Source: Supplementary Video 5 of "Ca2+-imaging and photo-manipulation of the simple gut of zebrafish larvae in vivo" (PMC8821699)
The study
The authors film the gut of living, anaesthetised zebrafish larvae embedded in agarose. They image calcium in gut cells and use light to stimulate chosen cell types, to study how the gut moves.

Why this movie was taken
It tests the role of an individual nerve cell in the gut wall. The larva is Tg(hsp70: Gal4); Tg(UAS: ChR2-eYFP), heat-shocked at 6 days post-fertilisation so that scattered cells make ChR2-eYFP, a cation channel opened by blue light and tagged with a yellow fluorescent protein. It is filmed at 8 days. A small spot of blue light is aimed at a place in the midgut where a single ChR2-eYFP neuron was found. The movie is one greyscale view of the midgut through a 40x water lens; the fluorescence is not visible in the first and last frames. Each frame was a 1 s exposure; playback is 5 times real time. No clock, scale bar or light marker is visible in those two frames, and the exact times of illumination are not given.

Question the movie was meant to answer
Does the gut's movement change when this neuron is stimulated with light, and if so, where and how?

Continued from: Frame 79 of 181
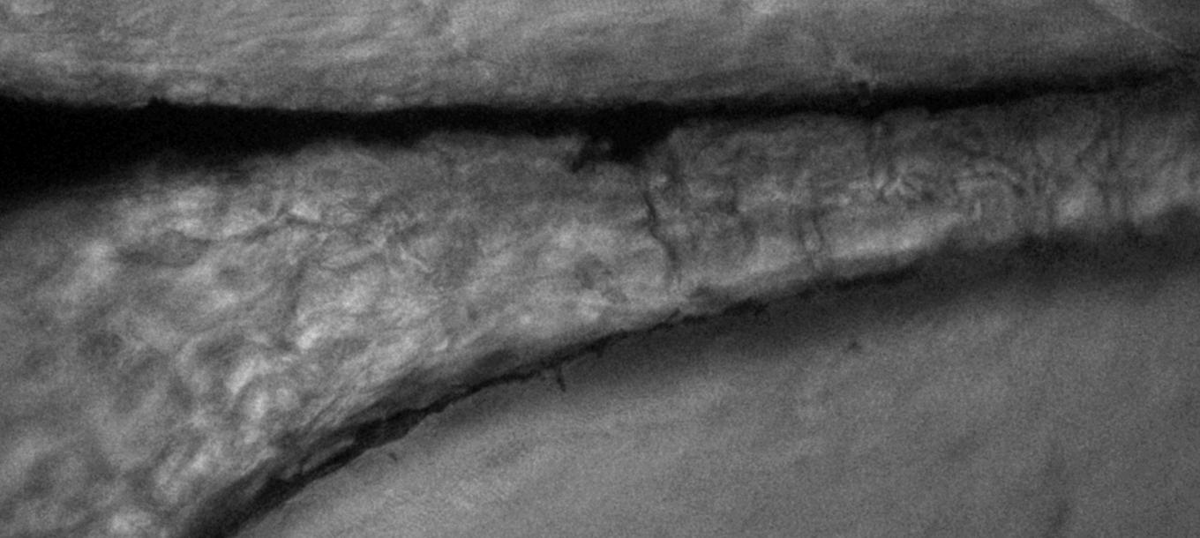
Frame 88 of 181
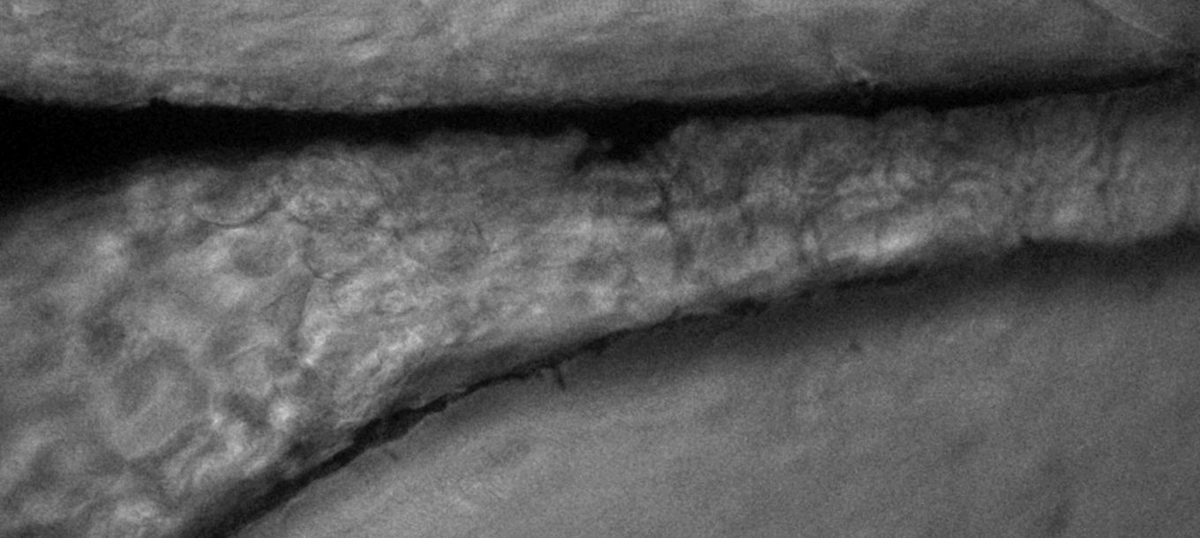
The wide midgut completes another squeeze and relaxes, as the recurring rhythm predicted, with no sign of renewed light. Its folds are still sheared at first, with oblique lines along the ventral-looking wall. The smaller rounded profiles return within about two frames, the large one next, and they then mostly hold, shifting at the end as the next squeeze begins. This repeatable pattern supports the view that the photostimulated neuron does not set the wide-part rhythm.

Farther along, the narrow tube first bunches its creases into a scalloped, oblique pattern, then loses most of them. Its ventral-looking edge becomes smoother and sits farther out, while the opposite border stays put. Circular muscle is probably relaxing there, letting the tube widen a little; contents pushed from next door, or wall tilting through focus, could look similar. The same widening came around frames 9, 35 and 60, so the narrow tube runs a slower cycle, near 26 s, that appeared before the light and continues without it.

Nearer the taper, creases draw slightly together and wavy folds gather, suggesting modest shortening that moves down the narrow tube over a few frames. This is much smaller than the drag during illumination, which has not clearly recurred.

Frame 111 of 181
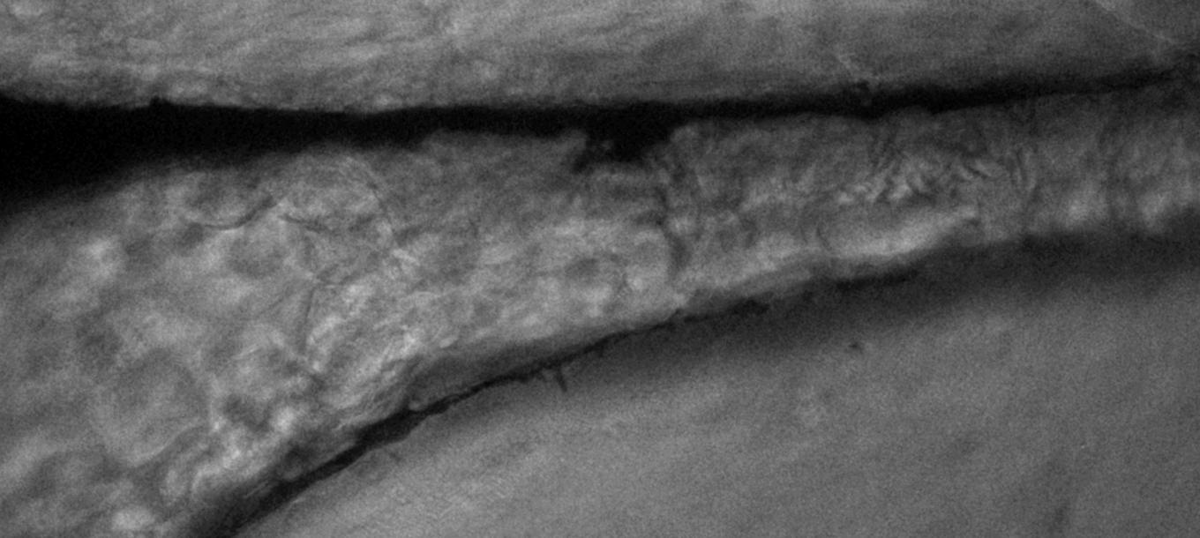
The wide midgut keeps its rhythm, with two more squeezes about a dozen frames apart and no return of the glow. In the first, folds align obliquely along the ventral-looking wall and the large rounded profile nearly disappears; it is back within four frames and settles further. The second leaves that profile partly visible while a neighbouring fold elongates, and recovery follows. It may be weaker, or simply sampled at another phase. Continued spacing near 12 s, if each frame is one exposure, further supports a muscle or ICC-like pacemaker that does not need the stimulated neuron.

The narrow tube is active again after its smooth, slightly wider phase. Oblique creases bunch into a fan, loosen, then crowd again beside a long fold, while its far ventral-looking edge moves slightly inward. Local muscle has probably regained tone, although focus may exaggerate the shift. No ring closes the lumen.

The taper and its crease shift only slightly and return, without the sustained drag seen during the glow. That keeps the drag a candidate for a neuronal effect, still seen only once.

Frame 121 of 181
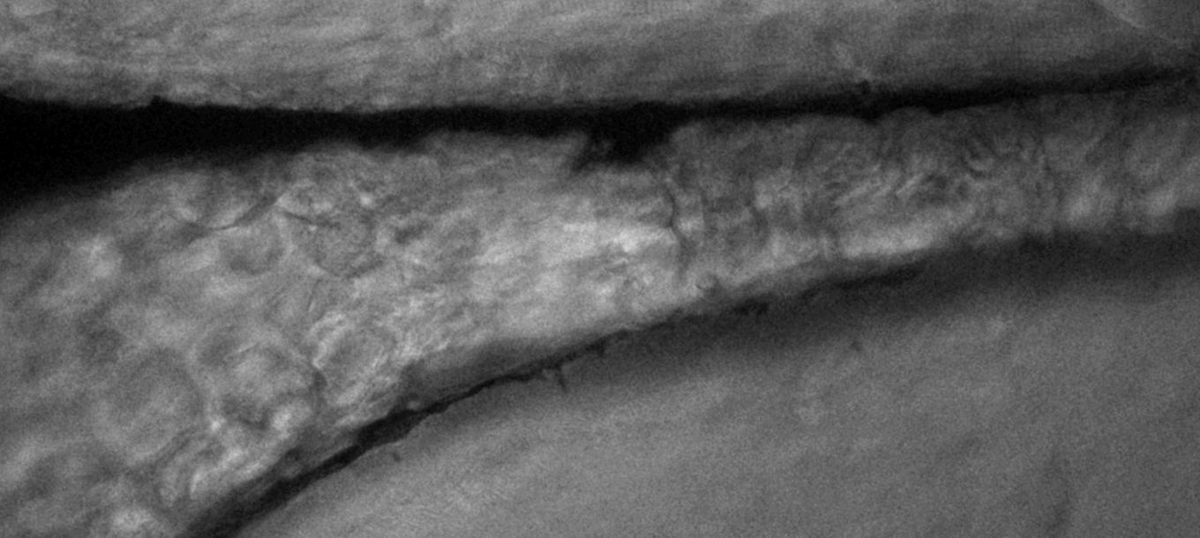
A second round of photostimulation has probably just begun. The diffuse glow returns at the taper only in the last frame, brightest beside the crease near the presumed ChR2-eYFP neuron, while the wall landmarks hardly move. The repeat at the same site strengthens the stimulus reading of the first glow. ChR2 should be depolarising the neuron again, but the taper shows no clear mechanical reply yet. Its crease had already sharpened before the light, so that folding cannot be a response.

The wide midgut meets the light in a quiet phase. Its sheared folds round up over about five frames, probably as muscle relaxes, then hold nearly still. The narrow tube first loosens its creases and smooths its far ventral-looking edge, then bunches into a fan again before the glow, continuing its own cycle.

This gives a useful test: slow drag of the taper toward the wide region, absent since the first glow, would favour a neuronal effect if it recurs now.

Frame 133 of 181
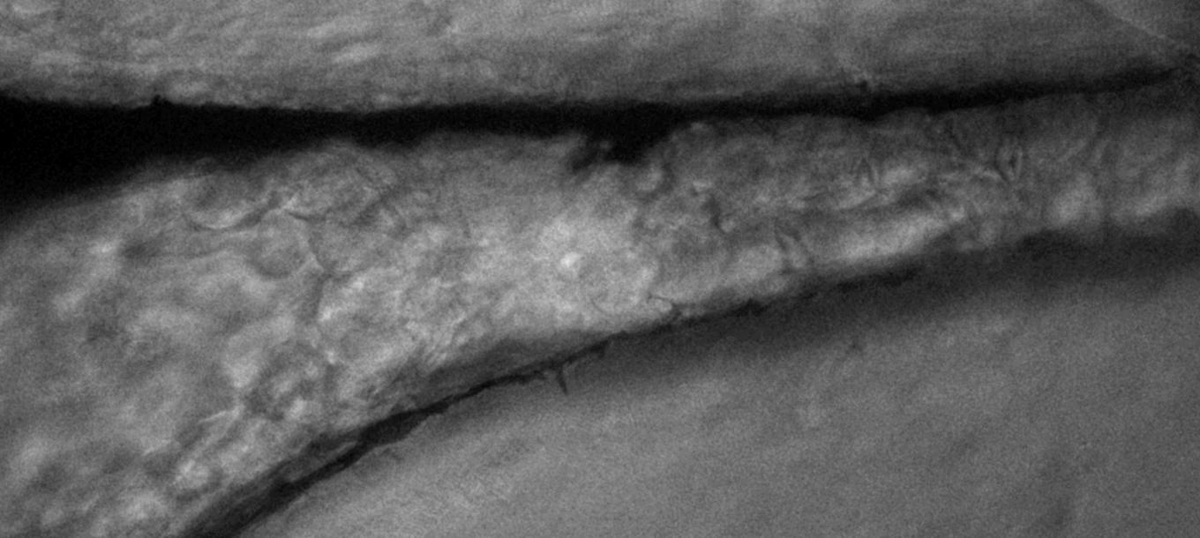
The contraction on the oral side of the neuron has returned with the second light period, which favours a neuronal effect. The presumed ChR2-eYFP cell body stays bright and slides toward the wide region and the ventral-looking border, beginning within a few frames, then slowing to a near halt after about a third of the local gut width. The wall farther into the wide region keeps its average place, so the stretch between shortens by about 30%, and its ventral-looking wall draws inward again beside a widening dark gap. Circular and longitudinal muscle are probably both active. On the narrow side the wall lengthens by about 10%, as if passively stretched.

The same place, side and time course as in the first glow, and the lack of such shortening between glows, make coincidence less likely. In mammals, excitatory enteric motor neurons project locally and orally, and local stimulation evokes contraction on the oral side [PMC3997013]; a similar polarity here would explain the pattern. Light acting on another ChR2-expressing cell remains possible.

The wide part squeezes around frames 125 to 127, losing its large rounded profile, and partly recovers. This comes when the ongoing rhythm predicts, so it is probably not evoked. The tube narrows locally, but no ring closes it.

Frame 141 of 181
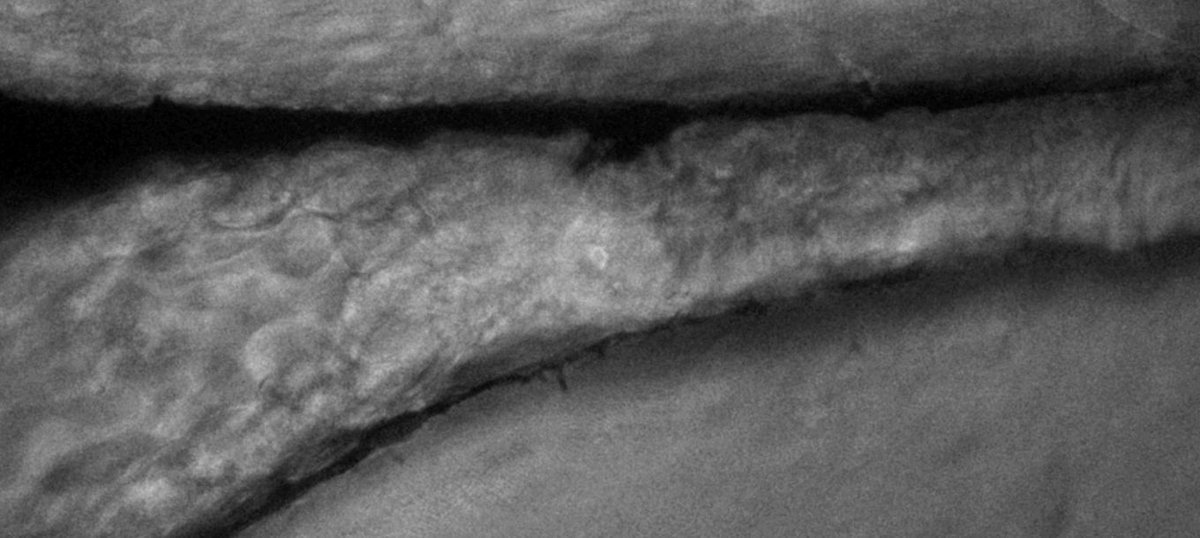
The contracted stretch on the oral side of the neuron holds while the light still appears to be on, but from frame 139 it is carried toward the narrow tube. The presumed ChR2-eYFP cell body keeps its place through frame 138, then jumps anally by frame 141, and the wide-side wall moves the same way by as much. The distance between them stays about 30% short, so this is a shift of the whole region, not the muscle letting go. The first glow ended its drag in the same way. The cell body now looks like a small ring, as membrane-bound ChR2-eYFP would in better focus.

The shift arrives as the narrow tube widens: it loses its crossed folds and long ventral crease, its far ventral-looking edge moves outward, and straight creases fan across it. Circular muscle there is probably relaxing, or contents are filling it. The same widening came near frames 60, 87 and 114, so this slow cycle of about 27 frames, which runs with and without light, probably times the shift rather than ChR2 desensitising.

In the wide part, a weak squeeze passes around frames 137 to 139, a dozen frames after the last, and the folds then move toward the taper with recovered outlines. The rhythm has kept its beat under the light.

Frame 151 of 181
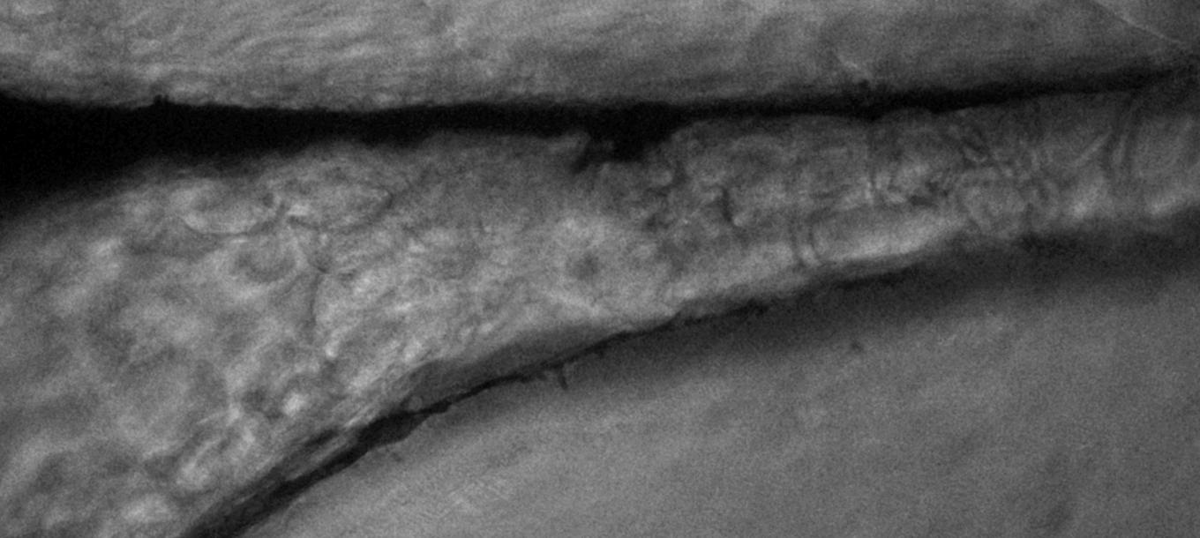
The second light period probably ends at frame 151: the diffuse glow at the taper disappears in one exposure, and a small dark spot is left near the presumed ChR2-eYFP cell body. The cell body had already blurred from about frame 146 while the glow persisted, probably by slipping out of focus. Illumination lasted 30 frames, as in the first round, strengthening the paired-stimulus reading.

The oral-side stretch remains about 30% short right up to switch-off, so its contraction is sustained by the light period rather than brief. Taper and wide-side wall drift back together toward the wide region, which changes the position of the contracted stretch but not its length.

The narrow tube regains tone: creases gather from about frame 144 and its far ventral-looking edge moves inward. The wide part holds until about frame 148, then squeezes. The large rounded profile dissolves, and by frame 151 folds shift away from the taper. This squeeze starts before switch-off, so it is not a response to it. It comes about 12 frames after the weak one near frame 138, so the wide-part rhythm neither paused nor slowed during stimulation, and there is no sign that the neuron inhibits it.

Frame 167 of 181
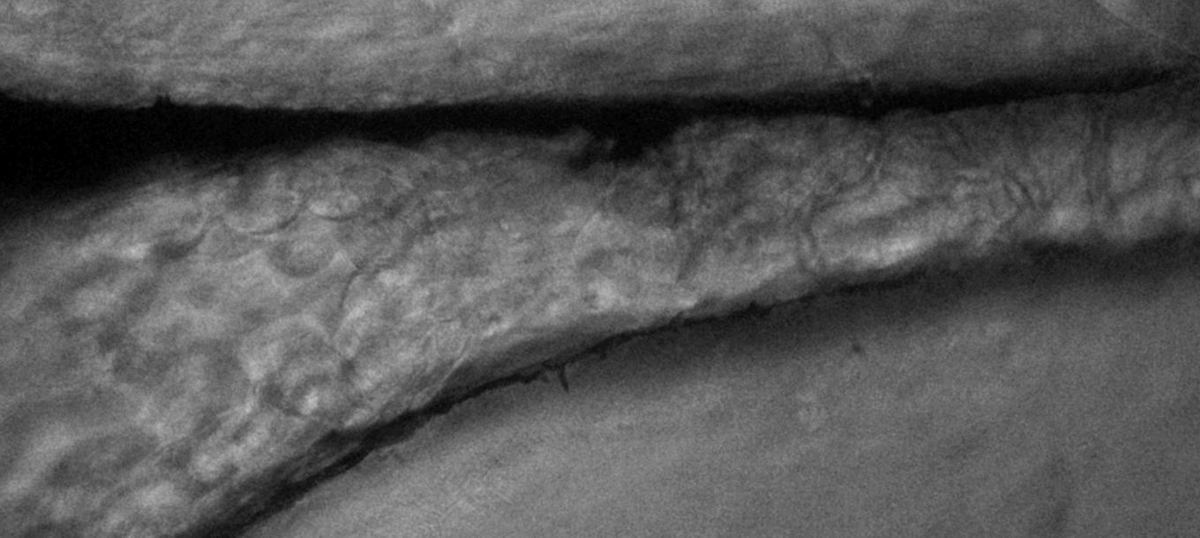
The wide midgut keeps its rhythm without visible light stimulation. Its folds rebound toward the taper by frame 154, then creep slowly away. By frame 162 the smaller rounded profile has dissolved and the neighbouring folds have sheared, about a dozen frames after the last squeeze. Recovery is quick: rounded outlines reappear by frame 164 and are clear by 167.

In the narrow tube, oblique creases deepen by frame 159, before the wide part visibly squeezes, then fan out and partly fade.

The taper barely moves until frame 159, makes a short step toward the wide region around frames 160 to 161, and from frame 164 is swept toward the narrow tube together with the wide-side wall. This sweep is about as fast as those during the two light periods, so that anal shift clearly does not require the neuron; it is probably spontaneous motility that carries the whole region. It also comes about 27 frames after the last one, near the period of the narrow tube's slow cycle.

The oral-side stretch is still short and lengthens only a little and unsteadily. Muscle there seems slow to relax after the light, or the spontaneous squeeze near frame 161 renews its shortening.

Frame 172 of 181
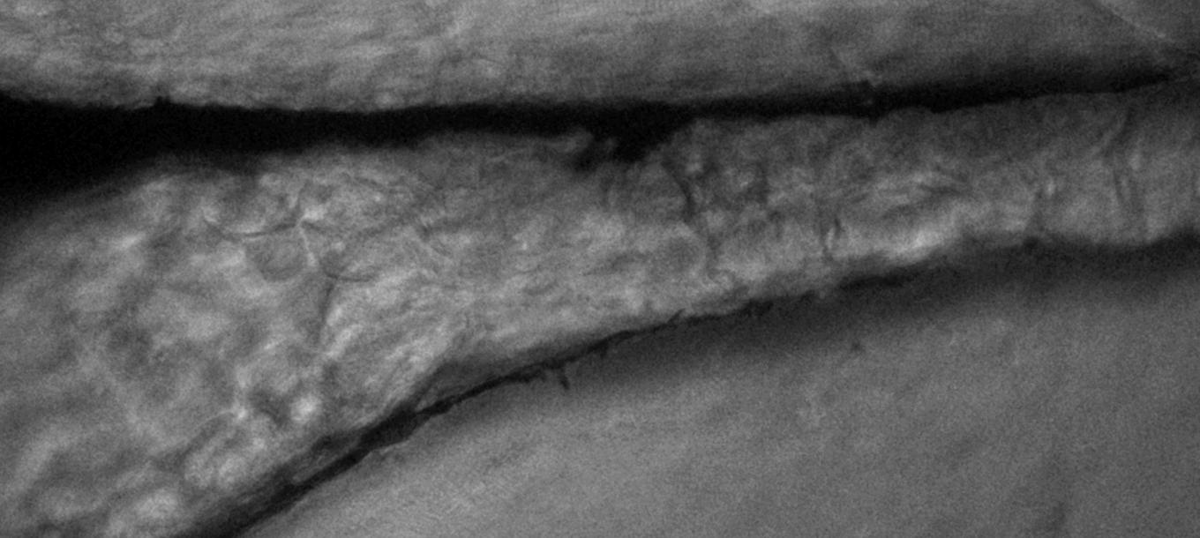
The wide midgut finishes its recovery and begins another spontaneous squeeze, about 11 frames after the last one and with no returning glow. Its folds drift toward the taper until about frame 169, then reverse abruptly by frame 172. The large rounded profile dissolves into oblique folds along the ventral-looking wall, while a smaller profile persists beneath sharper creases. Smooth muscle is probably contracting again, with a pull away from the taper, though some sharpening may be folds entering focus. The interval fits the earlier beats, which favours pacing independent of the neuron.

The anal sweep passes down the gut: the wide-side wall slows first, the taper and its creases next, and the narrow tube farther along one to two frames later, as its far ventral-looking edge bulges outward. That order fits a displacement travelling anally, as in the propulsive waves of zebrafish larvae generally, although passive tugging could also spread this way.

The taper then follows the new pull toward the wide region by roughly a tenth of the gut width in two frames. Unlike in the light periods, the wide-side wall moves with it and the stretch between them does not shorten, so this is a shift of the region rather than a local contraction. No ring closes.

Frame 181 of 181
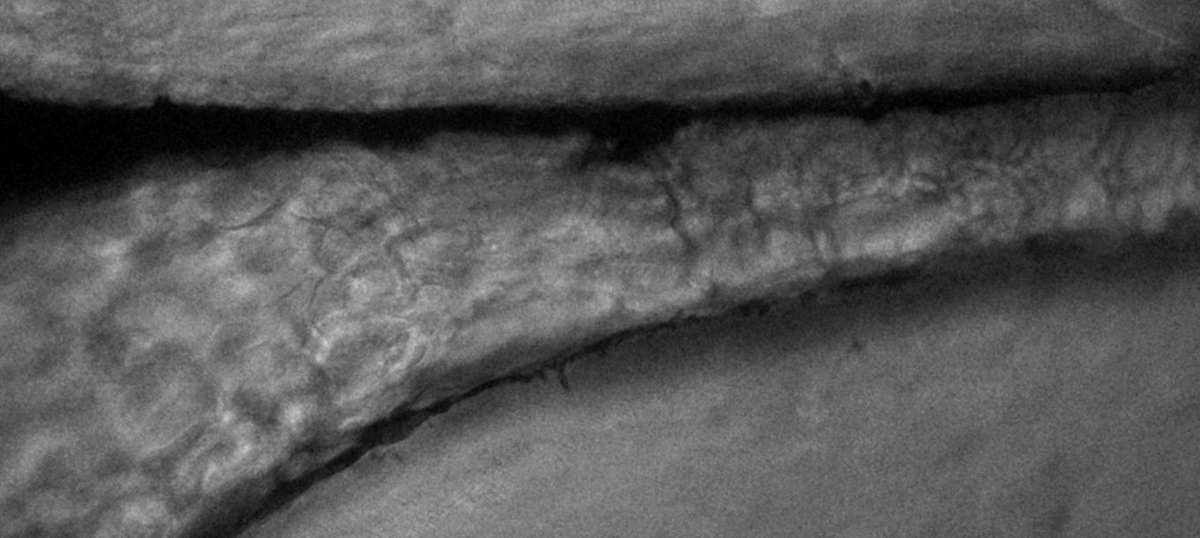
The wide midgut completes its last squeeze quickly. Folds are most sheared around frame 173; the rounded profiles re-form by about 175 and then hold nearly still, as smooth muscle probably relaxes into its quiet phase.

The narrow tube regains tone after its widening. Its few straight creases give way to crowded oblique folds from about frame 175, and by frame 181 its far ventral-looking edge sits farther in, probably as circular muscle contracts. This closes another of its slow cycles, which last about 27 frames and so run separately from the wide part's beat of about 12.

The taper's crease drifts back toward the wide region, with no diffuse glow, so movement in this direction does not require stimulation. The wide-side wall drifts farther the same way, however, so the stretch on the oral side of the neuron lengthens slightly instead of shortening, and its muscle is probably relaxing at last. That separates this recoil from the light periods, when the cell moved and the wide-side wall stayed. The neuron therefore probably drives a local oral-side contraction, while the two spontaneous rhythms continue around it. Two trials in one larva, without a light-only control at this site, cannot prove it.

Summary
The larval midgut is an epithelial tube moved by circular and longitudinal smooth muscle under enteric nerves. Two spontaneous rhythms run throughout. The wide, probably oral, part squeezes about every 12 frames (11–13, about as many seconds), and most squeezes spread from near the taper toward the wide end. The narrow tube smooths and widens about every 26–28 frames (near 9, 35, 60, 87, 114, 142 and 170). Larvae generally show similar anal-to-oral bulb waves and propulsive intestinal waves, and both are disturbed without enteric neurons [PMC5130169].

A glow at the taper, probably blue light with eYFP emission, is present in frames 32–61 and 121–150. In both periods the presumed ChR2-eYFP cell body slides toward the wide region, the wall on that side shortens by about a third, and its ventral-looking edge draws in, while the wall on the narrow side is slightly stretched. The region later shifts anally while the glow persists, but the shortening holds to the end of each period and relaxes slowly and partly afterwards. No ring closes the lumen.

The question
Yes, probably: light on this neuron is followed by a partial contraction of the gut on its oral side. It starts within a few frames, peaks at about frames 50–56 and 133–138, and lasts until the light ends. The same stretch varied by only a few percent before the light and between frames 92 and 120. The light periods began at different phases of the slow narrow-tube cycle, which argues against coincidence. Wide-part squeezes keep their beat before, during and after light, so the neuron does not appear to drive or stop them. In the paper's control movie of a GFP larva, light on the same schedule caused no sustained slide. Still, this is one larva and two trials, light timing is inferred from the glow, and there is no light-only control at this site. The neuron's transmitter cannot be determined.

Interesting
The response is polarised: shortening and narrowing orally, passive stretch anally. In mammals, excitatory enteric motor neurons project locally and orally, and local stimuli evoke oral contraction [PMC3997013]; the same wiring could act here. Confidence is moderate. Image calcium in the neuron and in muscle on both sides, trace its processes, and block cholinergic transmission.

Position and contraction come apart. The cell moves back anally in both light periods (from frames 54 and 139), yet the oral-side stretch stays short, and a similar anal sweep comes without light (from frame 164). All three accompany a widening of the narrow tube, so the slow cycle probably carries the contracted region along. Confidence is fairly high for the shift, moderate for its cause. Vary light onset relative to this cycle and measure segment length, not only displacement.

Relaxation after light is slow and incomplete, taking 15 frames or more although ChR2 should close within a second. Slow transmitters, lasting network activity or mechanical recoil could explain it. Confidence is low. Vary pulse length, and repeat in ChR2-negative siblings with long recordings afterwards.

